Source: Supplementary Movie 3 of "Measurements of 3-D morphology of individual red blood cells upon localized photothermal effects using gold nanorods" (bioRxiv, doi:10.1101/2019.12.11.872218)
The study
The authors place red blood cells from healthy human volunteers, diluted in Alsever's solution, on a coverslip coated with gold nanorods. A focused 808 nm near-infrared laser (beam diameter 8.5 µm, centred on the cell) heats the nanorods and so the cell, while optical diffraction tomography at 633 nm records its 3-D refractive index without labels.

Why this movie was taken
It belongs to the repeated-heating experiment, in which one cell receives a train of 2.3 s laser pulses (stated interval 4.6 s). Power here is 0.84 mW, the highest used (estimated maximum 90 °C). Colour is refractive index n, from white (1.35) through yellow and red to black (1.39); in these cells it reflects haemoglobin concentration. Three views of the same cell are shown: x-y (lower left), x-z (top) and y-z (right). The printed label gives time in seconds and, apparently, laser state (on/off). Each tomogram takes 0.3 s. The length of the black scale bar is not stated.

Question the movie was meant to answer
How do the shape and refractive index of a single red blood cell behave over repeated laser on/off cycles at this power?

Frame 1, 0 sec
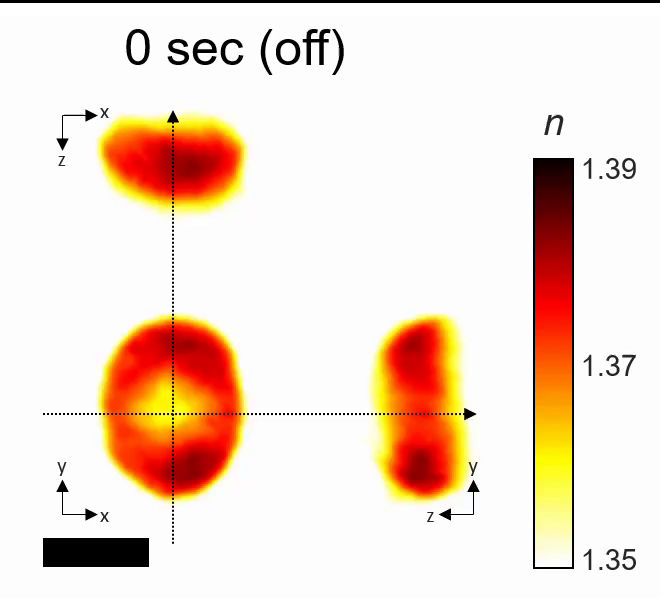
The system is a single human red blood cell: a membrane bag with no nucleus or organelles, packed with haemoglobin. A spectrin-actin network tethered beneath the lipid bilayer gives it elasticity, and excess membrane area for its volume allows the biconcave shape and the deformation needed to pass through capillaries. Haemoglobin supplies the contrast, since refractive index rises with its concentration. The nanorods below will turn near-infrared light into local heat, and the pulse train asks whether the cell recovers between pulses or accumulates damage. From other work, spectrin denatures near 49–50 °C, where almost no discocytes remain after 30 min (PMC6526551), and haemoglobin denatures at higher temperatures. The estimated 90 °C peak could threaten both, although brief exposure and steep gradients make the cell's actual temperature uncertain.

Before heating, the cell holds its haemoglobin and a broadly discoid form. In x-y, a rim reaching about 1.373–1.382 surrounds a centre near 1.36. The paler centre probably reflects thinness blurred by limited axial resolution rather than dilute haemoglobin. The rim is uneven: its two ends along y read higher than its sides, which gives y-z two dense lobes. The cell is not an ideal disc: its outline is oval, and x-z is flatter on one face, perhaps from adhesion or slight cupping. This is the baseline for later cycles.

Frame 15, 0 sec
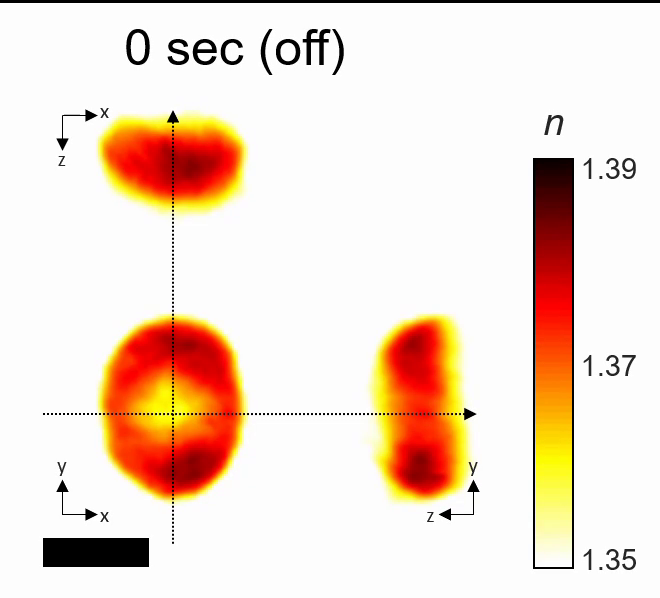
The red cell has not been heated yet and shows no response: its oval outline, uneven haemoglobin-rich rim and the profiles in both side views are all unchanged. Because the clock stays at 0 sec with the laser off, this is probably the same tomogram held on screen. It therefore extends the baseline view but does not independently show that the cell is stable over time.

The dimple reading stands even though the middle of the cell reaches about 1.38 in x-z and 1.373 in y-z. The peak index along each line agrees between the x-y and side views, so the three panels are almost certainly maximum projections rather than thin sections. The side views therefore look through the haemoglobin-rich rim, which hides the dimple. Only along z is there no rim in the way, and there the thin centre reads near 1.36.

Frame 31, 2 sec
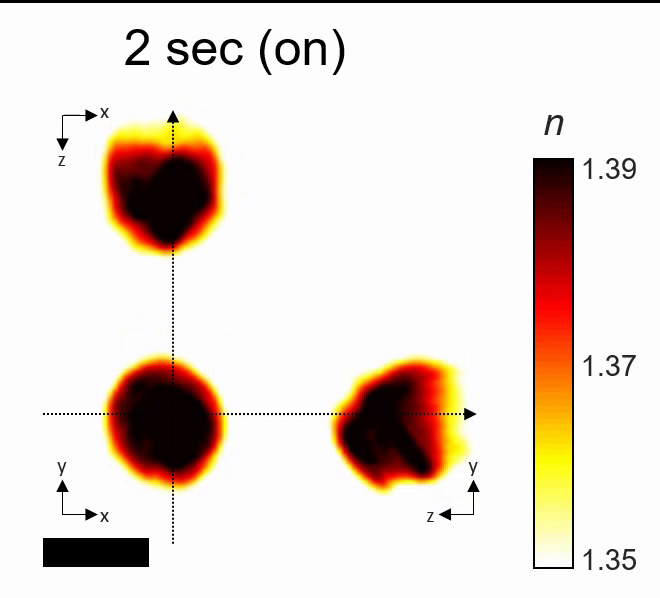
Within 2 s of the clock, under the laser, the red cell has collapsed from a disc into a compact, irregular near-spheroid. Its long axis in x-y shortens by roughly a quarter, its height grows by about 40%, and its pale centre disappears. Heat has probably unfolded spectrin, removing the elastic support for the disc. The cell bulges toward +z while its flat opposite face keeps its height, which suggests that this face is adhered to the coverslip.

The refractive index climbs from a peak of about 1.382 to at or beyond 1.39, over more than a third of the x-y outline and about a quarter of each side view. Rounding could explain much of this, because a thicker cell suffers less axial blur. From other work, normal haemoglobin is about 33 g/dL and adds 0.18 mL/g (PMC5430658), which would give about 1.40 in a medium near 1.34 (my assumption). The new value therefore need not exceed a healthy cell's true index. Water loss or heat-driven aggregation may add to it; the angular dense core and streak in y-z show that haemoglobin is unevenly packed, but not which. Warming water lowers its index, so heating alone would not darken the cell, though thermal lensing could distort the side views and the paler flat face.

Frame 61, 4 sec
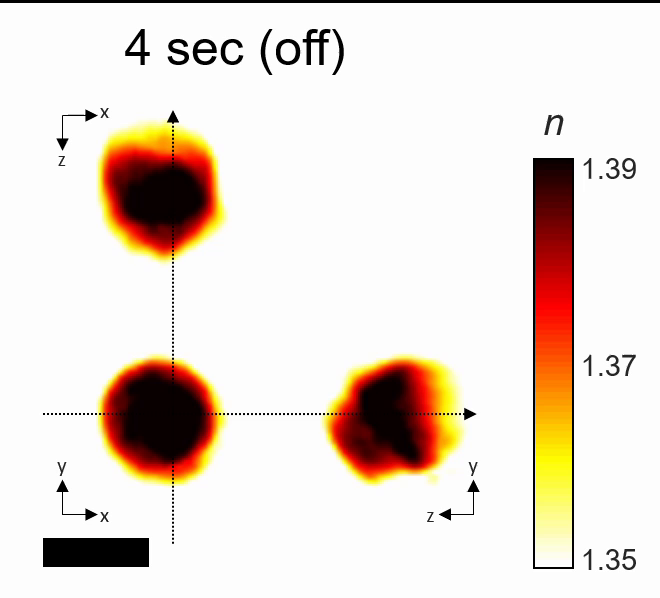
The red cell does not return to a disc once heating stops. With the laser off it stays a compact near-spheroid and becomes rounder in x-y, with no pale centre. Micrometre-scale heat should dissipate within milliseconds to tens of milliseconds, so the persistent shape is probably structural damage: unfolded spectrin that has not rebuilt an elastic network, leaving membrane tension to round the cell.

The interior relaxes only partly. The saturated core shrinks and the +z side falls from about 1.39 towards 1.38, though the outline is little changed in size. Water re-entry, haemoglobin redistribution or leakage through a damaged membrane could each contribute. The oblique dense streak in y-z persists after heating, which favours aggregated haemoglobin over a purely thermal optical effect.

The previously flat face is now domed and still pale, so the earlier adhesion reading is weaker: its flatness may have been partly thermal lensing, or the contact may have loosened.

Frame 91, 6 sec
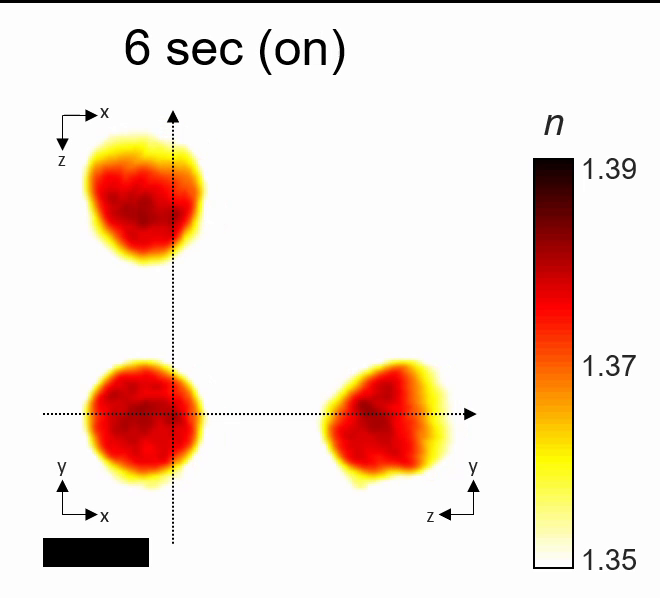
The red cell has probably begun to haemolyse, with haemoglobin leaking through a heat-damaged membrane. During this second pulse its interior falls from at or beyond 1.39 to about 1.371–1.381 in all three views. The views appear to be maximum projections, so no part of the cell keeps the earlier high index; the dense core has not simply moved out of view. Water entry alone would dilute the haemoglobin by swelling the cell, yet the outline stays similar or slightly smaller, which favours loss of contents. Heating also lowers refractive index and may contribute. The first pulse raised the index, so the membrane probably gave way only after that. If the index stays low with the laser off, loss becomes more likely.

The loss is partial: the cell remains well above its surroundings and is still a rounded near-spheroid. A faint, dilute tail projects from its −y side; it could be a membrane bleb or escaping haemoglobin, and its index cannot tell which. The dense streak in y-z has largely dispersed, so my reading of it as aggregated haemoglobin is weaker; concentrated, still-soluble haemoglobin fits better.

The cell has also shifted toward −x by about 13% of its diameter, so it is not firmly anchored, perhaps pushed by heat-driven flow.

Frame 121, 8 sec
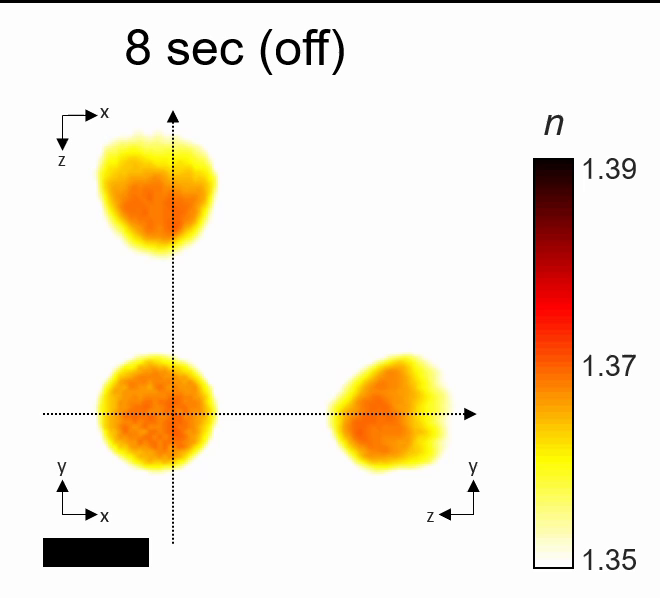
The red cell keeps losing haemoglobin after the second pulse ends. With the laser off, its interior drops from about 1.375–1.383 to about 1.365–1.37 in all three views. Cooling should raise the index slightly, so this fall argues against heat-lowered index as the main cause at 6 sec. Dilution by swelling would need a visibly larger cell, but the x-y diameter is almost unchanged and the height is slightly smaller. Haemolysis through a membrane that has not resealed is therefore the best explanation.

A large tear would probably empty a cell this small within about a second. The remaining contrast suggests small pores, or a brief opening, though the frames do not show the leak site. The denser core has faded into a more even interior, which fits soluble haemoglobin mixing and escaping rather than a fixed aggregate. The cell stays rounded and also moves back toward +x, consistent with a heat-driven push ending, though drift is possible.

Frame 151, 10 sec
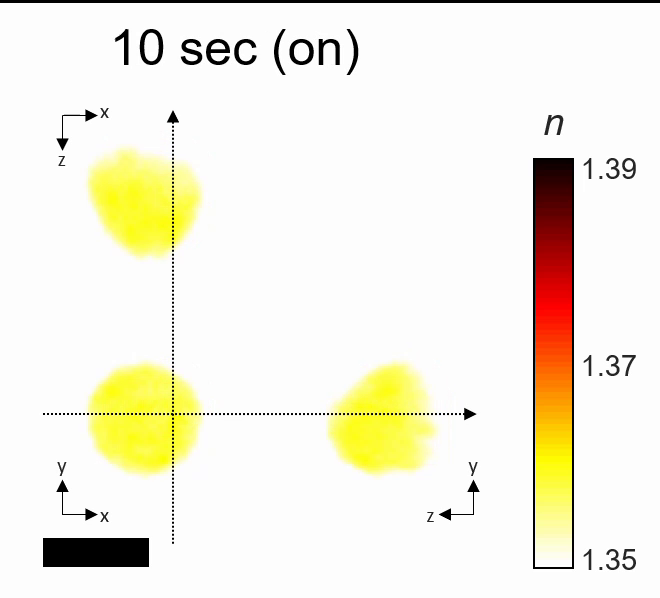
The red cell loses still more haemoglobin during the third pulse and is becoming a dilute, ghost-like sac. Its interior falls from about 1.365–1.37 to about 1.358–1.36 in all three views and becomes nearly uniform, as expected if soluble protein mixes and escapes. Heating could explain much of this latest step: I called its effect slight at 8 sec, but at the estimated peak temperature water's index could drop by nearly 0.01. Comparing the two laser-on frames is safer, because heating should largely cancel, and there the index has dropped by about 0.02 since 6 sec without swelling. That supports continuing leakage.

The cell keeps its rounded form, so it has not burst apart. Its slightly smaller outline and ragged −z face may partly reflect margins fading below 1.35, although membrane blebbing is possible. It shifts toward −x again with the laser on, which favours a heat-linked push or optical displacement over random drift.

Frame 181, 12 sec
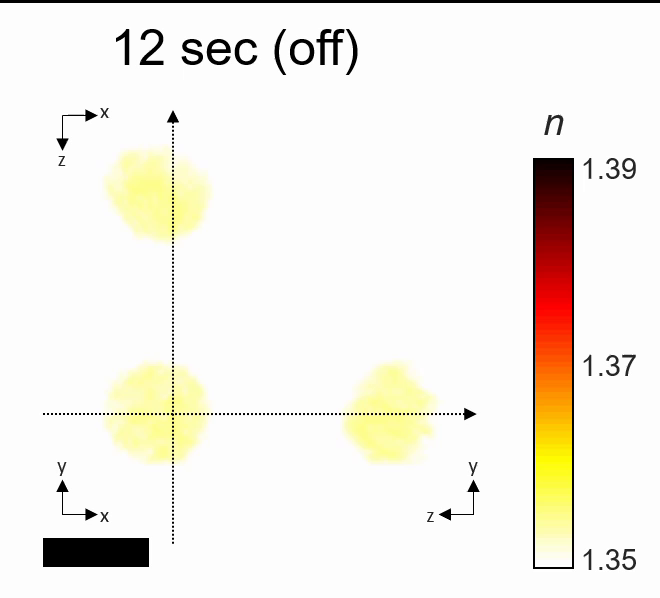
The red cell continues to haemolyse after the third pulse, and is now close to a ghost: a membrane sac holding only dilute haemoglobin. With the laser off, its interior falls from about 1.358–1.36 to about 1.353–1.355 in all three views. Cooling should have raised the index, so the missing rebound weakens my suggestion at 10 sec that heating explained much of that step. Between the laser-off frames at 8 and 12 sec the drop is about 0.013 without swelling, so the membrane is probably still leaking rather than resealed.

The cell stays rounded, but its x-y diameter looks slightly smaller and its height about 15% lower, mostly from the +z side. Fading margins below the 1.35 display floor could produce this, so true shrinkage is uncertain. Faint patches may be residual haemoglobin, perhaps membrane-bound, or noise. The cell shifts back toward +x, again tracking the laser state.

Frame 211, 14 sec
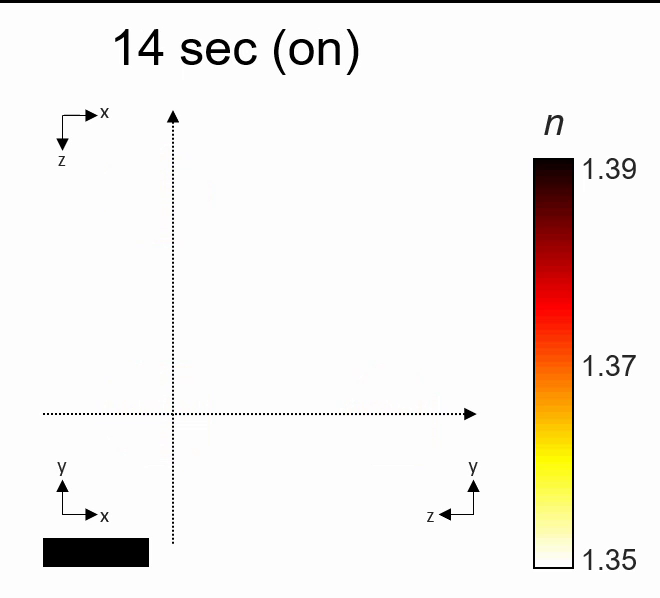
The red cell has now lost so much of its haemoglobin that its interior falls below the 1.35 display floor, and no cell body can be made out in any view during the fourth pulse. This need not mean it burst. If the medium's index is near 1.34 (my assumption), the cell's excess over it has shrunk by roughly 30% every 2 s since 6 sec, and that gradual leak alone would bring it to about 1.35 now. Laser heating could add the last small drop.

A ghost of lipid and damaged spectrin probably remains, because a membrane this thin, around dilute contents, would not show on this scale. By the same estimate, up to about a quarter of the original haemoglobin concentration could still be inside. Sudden rupture or detachment out of view cannot be excluded. Reappearance with the laser off would point to heating; continued absence would support emptying, but could not separate it from rupture or detachment.

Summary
A red blood cell's biconcave shape depends on spectrin beneath a membrane with excess area, while a sealed membrane retains the haemoglobin that gives refractive index contrast. Before heating, the cell was disc-like (0 sec). By 2 sec, with the laser on, it had become a compact near-spheroid reading at or beyond 1.39, probably because heat damaged spectrin. Much of that rise may come from rounding, which reduces axial blur; water loss or haemoglobin aggregation may add to it. It became rounder at 4 sec (off) without regaining its dimple.

From 6 sec its interior became steadily more dilute without visible swelling: about 1.371–1.381 (6, on), 1.365–1.37 (8, off), 1.358–1.36 (10, on) and 1.353–1.355 (12, off). This is best explained by haemoglobin leaking through a damaged membrane. The interior became more uniform while the outline stayed rounded, which favours gradual leakage of soluble protein over bursting. No cell body exceeded the 1.35 floor at 14 (on), and none reappeared at 16 (off) or 18 sec (on). A ghost may remain below the floor.

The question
The movie answers the question clearly for this cell's visible behaviour, but only partly for the mechanism. At 0.84 mW the cell does not cycle reversibly. The first pulse converts it to a compact near-spheroid that persists with the laser off (0, 2, 4 sec). Its refractive index first rises (2), relaxes partly (4), then falls through laser-on and laser-off frames alike (6–12) until it is undetectable on this scale (14–18). Cooling brings no rebound after the second or third pulse (8, 12) and no reappearance after the fourth (16), so reversible thermal optics cannot explain the decline. Haemolysis is the best inference, but the leak itself is not seen, and late rupture or detachment cannot be excluded.

In the study's two companion movies, presumably at lower power, the labels alternate on and off in the same way. One cell stays a ring-shaped disc. The other bulges at its centre, growing about a fifth taller by 18 sec. Both keep their haemoglobin, with a slightly rising index, so a repeated pulse train does not empty a cell unless the heating is strong enough. One cell per condition, with no unheated control, cannot show how typical this is.

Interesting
First, the leak continues with the laser off, losing roughly a quarter to a third of the cell's excess index at each 2 s step if the medium is near 1.34. For a normal-sized cell, simple diffusion would need an opening of roughly tens of nanometres to 100 nm in radius, or several smaller ones. In electroporated red cells, contraction ejects about 55% of the cytosol in about 1 s (PMC10097772); the loss here is slower. I am moderately sure of the slow leak and unsure of the pore size. Differently sized fluorescent dextrans outside the cell, with faster imaging, would test it.

Second, the spheroid appears to have less surface than the disc. Membrane may have been shed as vesicles or folded below resolution; a faint tail on the −y side at 6 sec could be a bleb. I have low to moderate confidence, because limited axial resolution distorts area. A lipid dye would show vesicles, and also whether a ghost remains after 14 sec.

Third, the cell sits toward −x at 6 and 10 sec (on) and returns by 8 and 12 sec, by about a tenth of its diameter. The first pulse does not fit: the cell is no further toward −x at 2 sec (on) than at 4 sec (off). The bulging companion cell also shifts slightly with the laser, along y, while keeping its haemoglobin, so such movement does not require lysis. The cell may be loosely tethered and pushed by thermal flow, or only optically displaced. With only two cycles I am moderately sure of the pattern and not of its cause. Tracer beads and a fixed particle would separate these.

